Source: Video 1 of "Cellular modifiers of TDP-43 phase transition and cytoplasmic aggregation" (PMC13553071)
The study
The authors use chemical and genome-wide siRNA screens in a human cell line to look for cellular processes that affect the phase behaviour of TDP-43, an RNA-binding protein linked to ALS and frontotemporal dementia. They use an RNA-binding-defective mutant, TDP-43 2KQ, which forms spherical, mostly nuclear condensates called anisosomes.

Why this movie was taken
It is part of the tests of RNA splicing. DLD1 cells stably carrying doxycycline-inducible TDP-43 2KQ tagged with the green fluorescent protein Clover were induced to form anisosomes, then treated with the splicing inhibitor Pladienolide-B (PlaB, 20 nM) for 5 h before live confocal imaging. Green is TDP-43 2KQ-Clover; no other marker is described. The view is a 3D reconstruction from confocal sections. The printed clock runs from 00:00 to 04:15, probably min:s (units not stated; the methods give 30 min of imaging for such experiments). No scale bar is visible in the frames supplied. The green arrows are annotations added by the authors. There is no untreated control in this file.

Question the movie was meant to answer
How do preformed TDP-43 condensates behave over time in living cells when splicing is inhibited?

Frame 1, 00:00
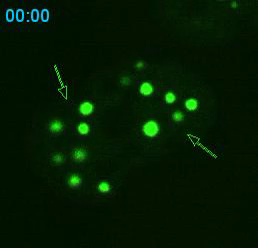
TDP-43 normally shuttles through the nucleus bound to GU-rich RNA, regulating splicing, and RNA binding helps keep it soluble. The 2KQ mutant binds RNA poorly, so it demixes from the nucleoplasm into anisosomes, which in other work have a dense, mobile TDP-43 shell around a liquid core enriched in HSP70-family chaperones and can solidify with time (PMC11668305). Pladienolide-B blocks SF3B1 in the U2 snRNP (PMC5458519), stalling spliceosome assembly and altering the nuclear pool of RNA and RNA-binding proteins. The experiment asks whether that change alters how existing condensates move, fuse or hold their shape.

After 5 h in the drug, TDP-43 2KQ-Clover is still strongly condensed: about fourteen discrete bodies sit in two groups, with another body at the edge of the field in an adjacent cell. The weak diffuse pool fills one continuous bean-shaped outline around both groups, so they most likely share a single nucleus, although no nuclear marker confirms it. A dark patch between the groups that excludes the protein is probably a nucleolus. The brightest bodies are nearly circular and smooth, as expected if surface tension shapes a fluid-like condensate, but roundness alone does not prove fluidity. No hollow shell is resolved, perhaps because the signal is saturated. The dimmer, softer bodies may simply lie at other depths. Several bodies are close neighbours but remain separate, so the coming frames can test whether they coalesce on contact. Without an untreated control, none of this can yet be attributed to PlaB.

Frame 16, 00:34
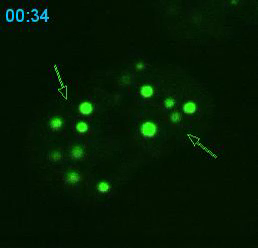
The TDP-43 2KQ condensates are shifting slightly without merging. All fourteen bodies in the two groups can still be followed individually, and the brightest keep their size and round outline, so none has visibly fused, split or dissolved.

Much of the movement is shared. Four dimmer bodies in the left group shift together by similar amounts while their brighter neighbours move less, and several bodies in the right group drift the opposite way. Whole-field drift alone cannot explain this. Opposite motion at the two ends of one nucleus is what a slight turn would give: a rotation of about 2° accounts for roughly half of the unequal movement. Deformation of the nucleus and local jostling within the chromatin probably supply the rest.

The clearest relative motion is in the right group, where two smaller condensates near the arrow have moved closer but still have a gap between them. Both have dimmed, probably by shifting in depth, although some loss of protein cannot be excluded. Because they have not clearly touched, their separation says nothing yet about whether PlaB impairs fusion.

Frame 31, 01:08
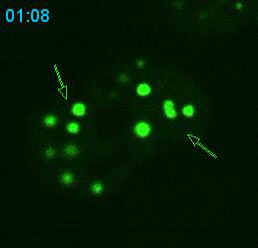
Two TDP-43 2KQ condensates in the right group have probably begun to fuse. The small pair near the arrow was still separate at 00:51, but by 01:08 it forms one two-lobed body with a shallow waist and no visible gap. When liquid droplets touch, surface tension opens a neck between them and then pulls the pair toward a sphere. This shape fits an early or slow stage of that process, though adhesion without mixing, or overlap in depth, could look similar. Rounding would support fluid coalescence, while a lasting waist would suggest viscous or gel-like material, or a shell that resists merging.

Both partners brightened as they met, so their earlier dimming was probably a shift in depth rather than loss of protein. Most other condensates move left by differing amounts while staying separate, and those in the neighbouring cell move the opposite way, so cell or nuclear motion probably contributes. Contact is evidently possible in PlaB, but whether the drug promotes it remains untested here.

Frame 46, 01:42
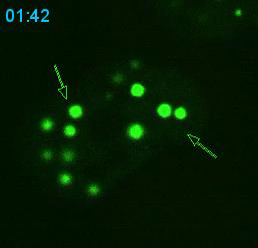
The two touching TDP-43 2KQ condensates have coalesced into one, which supports fluid fusion over the adhesion or depth overlap considered earlier. Their waist was gone by 01:25, and the single smooth, round body persists at 01:42. Its diameter is about a quarter to a third larger than either lobe's, roughly what pooling two similar spheres would give, so the smaller partner was probably neither lost nor hidden.

Rounding took no more than one 17 s step, if the clock reads min:s. Surface tension therefore outweighed internal viscosity quickly, and any TDP-43-rich shell must have been fluid enough to open and reseal. After 5 h in PlaB, these condensates have not hardened into gels, although nothing here shows that the drug caused or sped up the fusion.

The merged body now lies close to its outer neighbour, whose gap has narrowed, partly because that neighbour moved farther in the shared drift. The bright pair in the left group remains separate.

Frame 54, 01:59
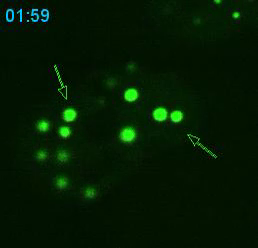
The TDP-43 2KQ condensates are still waiting to meet: none fuses in this interval and no pair touches. The two bright bodies beside the left arrow approach each other, their gap shrinking by roughly a third because the upper one moved farther. On the right, the merged body and its outer neighbour travel together with their narrow gap essentially unchanged. Being close for one 17 s step is therefore not enough. Intervening chromatin, a depth offset or simply slow motion could each keep them apart, and nothing here separates these. Simulations of nucleoli do predict that the chromatin network slows droplet motion and hinders coalescence (PMC8613291). The merged body remains round, with no sign of splitting.

Nearly all condensates move the same way by unequal amounts, and the faint outline of the diffuse nuclear pool shifts by about the same amount as their average, so the nucleus as a whole is carrying them. Bodies in the neighbouring cell now move the same way too, so whole-field drift may contribute, with nuclear deformation adding the differences. The two lowest bodies dim, most likely from a depth shift.

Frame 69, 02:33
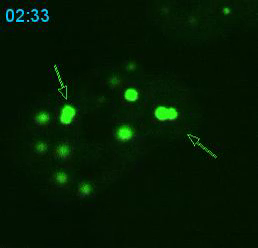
Two more pairs of TDP-43 2KQ condensates have met and are probably fusing: the bright pair in the left group, and the earlier fusion product with its outer neighbour. Both gaps had closed by 02:16. By 02:33 the lobes sit closer together, leaving only a slight notch on the left but a clear waist on the right, as expected when surface tension widens a neck. Overlap in depth could mimic this until the bodies round up.

Neither pair rounded within the next 17 s step. Length-to-width falls from about 1.9 to 1.4 on the left and from 2.2 to 1.7 on the right, whereas the first pair went from about 1.8 to round in one step. These lobes average only some 10–20% wider than the first pair's, and relaxation time is expected to scale with size, so size alone seems too small a cause. Differences in viscosity, surface tension or shell, or tilt of a pair in depth, could add to it. Whatever kept the right pair apart was short-lived.

The lower left partner rose farther than the upper one, along with nearby dim condensates, so nuclear rotation or deformation probably helped bring that pair together. Bodies without close neighbours stay separate and round.

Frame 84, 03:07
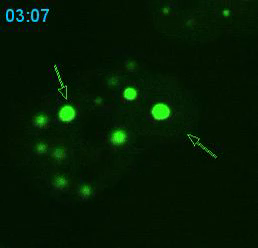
Both touching pairs of TDP-43 2KQ condensates have now pooled into single bodies, which supports liquid fusion over overlap in depth. The left pair loses its notch and is slightly oval by 02:50, then round by 03:07. The right pair shortens from two lobes to a capsule with a faint waist, then to a nearly round body that is still about 10% longer than wide. This ordered relaxation is what surface tension working against internal viscosity would produce. The right product now probably contains three of the original condensates, so fusion has not made its surface resistant to further merging.

First contact fell between 01:59 and 02:16, so the left pair took about 34–68 s to round, and the right pair is not quite round at least 51 s after touching. The first pair needed less than 34 s from contact. Size differences are too small to explain much of this, but with three events and 17 s sampling a real difference in viscosity or surface tension cannot be claimed.

Unpaired condensates persist, and the large central one drifts away from the bright body above it. A faint body brightens, more likely through a depth shift than new condensation. The condensates are therefore becoming fewer and larger through contact, but PlaB's contribution remains untested here.

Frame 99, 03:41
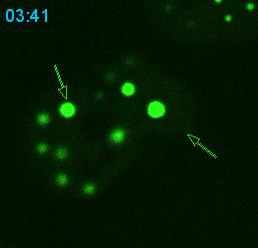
The fused TDP-43 2KQ condensates are settling into stable spheres. The right-hand product, still slightly elongated at 03:07, is almost circular by 03:24 and stays so at 03:41, completing the surface-tension-driven relaxation. The left product also stays round, and neither shows a lasting waist or splits, so merging looks irreversible on this timescale.

No new contact forms. The left product and its dimmer outer neighbour come slightly closer but keep a clear gap, while the other bodies largely hold their spacing. This fits encounters, rather than the ability to merge, limiting coarsening. Several faint upper bodies dim, and the large central body also fades and softens. A shift in depth is likeliest. Slow transfer of protein from small to large droplets fits less well, because a large droplet fades too and neither fusion product visibly grows, although saturation limits that test.

The faint haze still surrounds both groups at an almost unchanged level, so the diffuse nuclear pool is neither filling nor draining noticeably. Condensates in the adjacent cell move toward this nucleus, and more enter from beyond the field edge, so they are not newly formed.

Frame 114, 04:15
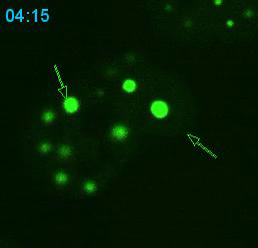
The TDP-43 2KQ condensates are coarsening no further over this last interval: none visibly fuses, splits or newly forms. Both large fusion products stay round, more than a minute after rounding for the left one, as expected of relaxed liquid droplets held by surface tension.

The left product's approach to its outer neighbour stalls, because both move inward together and keep their gap. Across this cell, left-hand bodies shift up and inward, the right product moves outward, and the two lowest barely move. Slight rotation or deformation of the nucleus, added to drift, probably carries them, while bodies in the adjacent cell mostly move the opposite way. The central body briefly brightens then dims, most likely by shifting in depth.

Three fusions in about four minutes show that condensates remain fluid and fusion-competent after 5 h in PlaB, with encounters probably setting the pace. Whether splicing inhibition increases fluidity or fusion needs the untreated comparison.

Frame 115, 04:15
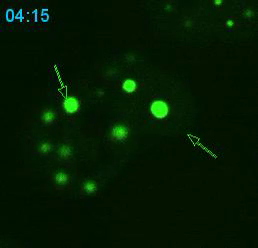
The TDP-43 2KQ condensates show no change here. The clock still reads 04:15 and every body keeps its place, size and outline, so this is the same time point held and adds no evidence about how long the fused droplets stay stable.

The endpoint is nine clear condensates and about three very faint ones in this cell, with both large fusion products round and apart from their neighbours. That fits loss of bodies by pairwise merging, although the faint ones, probably at other depths, make an exact tally unreliable. TDP-43 2KQ remains strongly condensed over a weak diffuse haze, so fusion redistributed protein among droplets without visibly dissolving them. The movie therefore supports liquid-like condensates after 5 h in PlaB, but cannot show that blocking splicing made them so.

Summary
TDP-43 2KQ binds RNA poorly and demixes from the nucleoplasm into condensates that behave here as liquid droplets. After 5 h in PlaB, about fourteen round bodies lie within a faint diffuse haze whose continuous bean-shaped outline marks most likely one nucleus (00:00). On average they shift as far as that outline does, so the moving nucleus carries them. The adjacent cell often moves the other way, which stage drift alone would not give. Unequal local motion on top of this brings some neighbours together.

Three fusions follow. Two small condensates touch by 01:08 and form one sphere by 01:25. By 02:16 that product has met its outer neighbour, and the bright left pair has also made contact. Both are two-lobed at 02:33. The left pair is round by 03:07 and the right by 03:24, as expected when surface tension works against internal viscosity. Both products stay round to 04:15, and none splits. Nine clear condensates and about three very faint ones remain. The haze stays almost constant, so the system has become fewer, larger droplets without visible dissolution, with encounters probably setting the pace.

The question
Preformed TDP-43 2KQ condensates under PlaB persist, move, fuse on contact and relax into larger spheres, in less than 34 s for the first pair, 34–68 s for the left pair and about 51–85 s for the right, if the clock reads min:s. The movie answers clearly how these condensates behave: 01:08 and 02:33 show joined lobes, 01:25, 03:07 and 03:24 the rounded products, and 03:41–04:15 their stability. Rounding after contact argues against simple adhesion or depth overlap, and against hardening into gels.

It answers only partly what splicing inhibition does. One main cell, no untreated control and no view before the drug mean that faster fusion or greater fluidity cannot be attributed to PlaB. The paper's other movie, made under a block of XPO1-mediated export, also shows three pairs merging and rounding, so fusion is not peculiar to PlaB; it is not an untreated control either.

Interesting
1. Fusion is uneven. Two dim lower-left condensates stay close neighbours throughout without touching, while other pairs that start about as far apart merge. Chromatin or different depths could separate them. I am moderately sure of the lasting gap, but unsure of its cause. Chromatin labelling with depth-resolved tracking would test this.

2. The nuclear interior probably rearranges. From 00:00 to 04:15 the central condensate moves about twice as far as the nucleus as a whole and away from the bright body above it, while the nuclear outline shortens by about 7% along its length. Net rotation of only a few degrees cannot explain this, so deformation, tilt or local mobility is more likely. I am confident of the unequal motion, less so of its cause. A histone and lamin marker, with and without PlaB, could separate these.

3. The larger pairs round more slowly than the first small pair. Starting from a similar two-lobed shape, the first becomes round in one 17 s step, while the others need at least two or three. Their lobes average only some 10–20% wider, so simple size scaling looks insufficient. Viscosity, surface tension, shell or tilt in depth could differ. Product diameters look roughly compatible with volume pooling. I have low confidence because there are three events, coarse sampling and saturation. Faster, unsaturated imaging of many fusions, with photobleaching recovery, would test it.

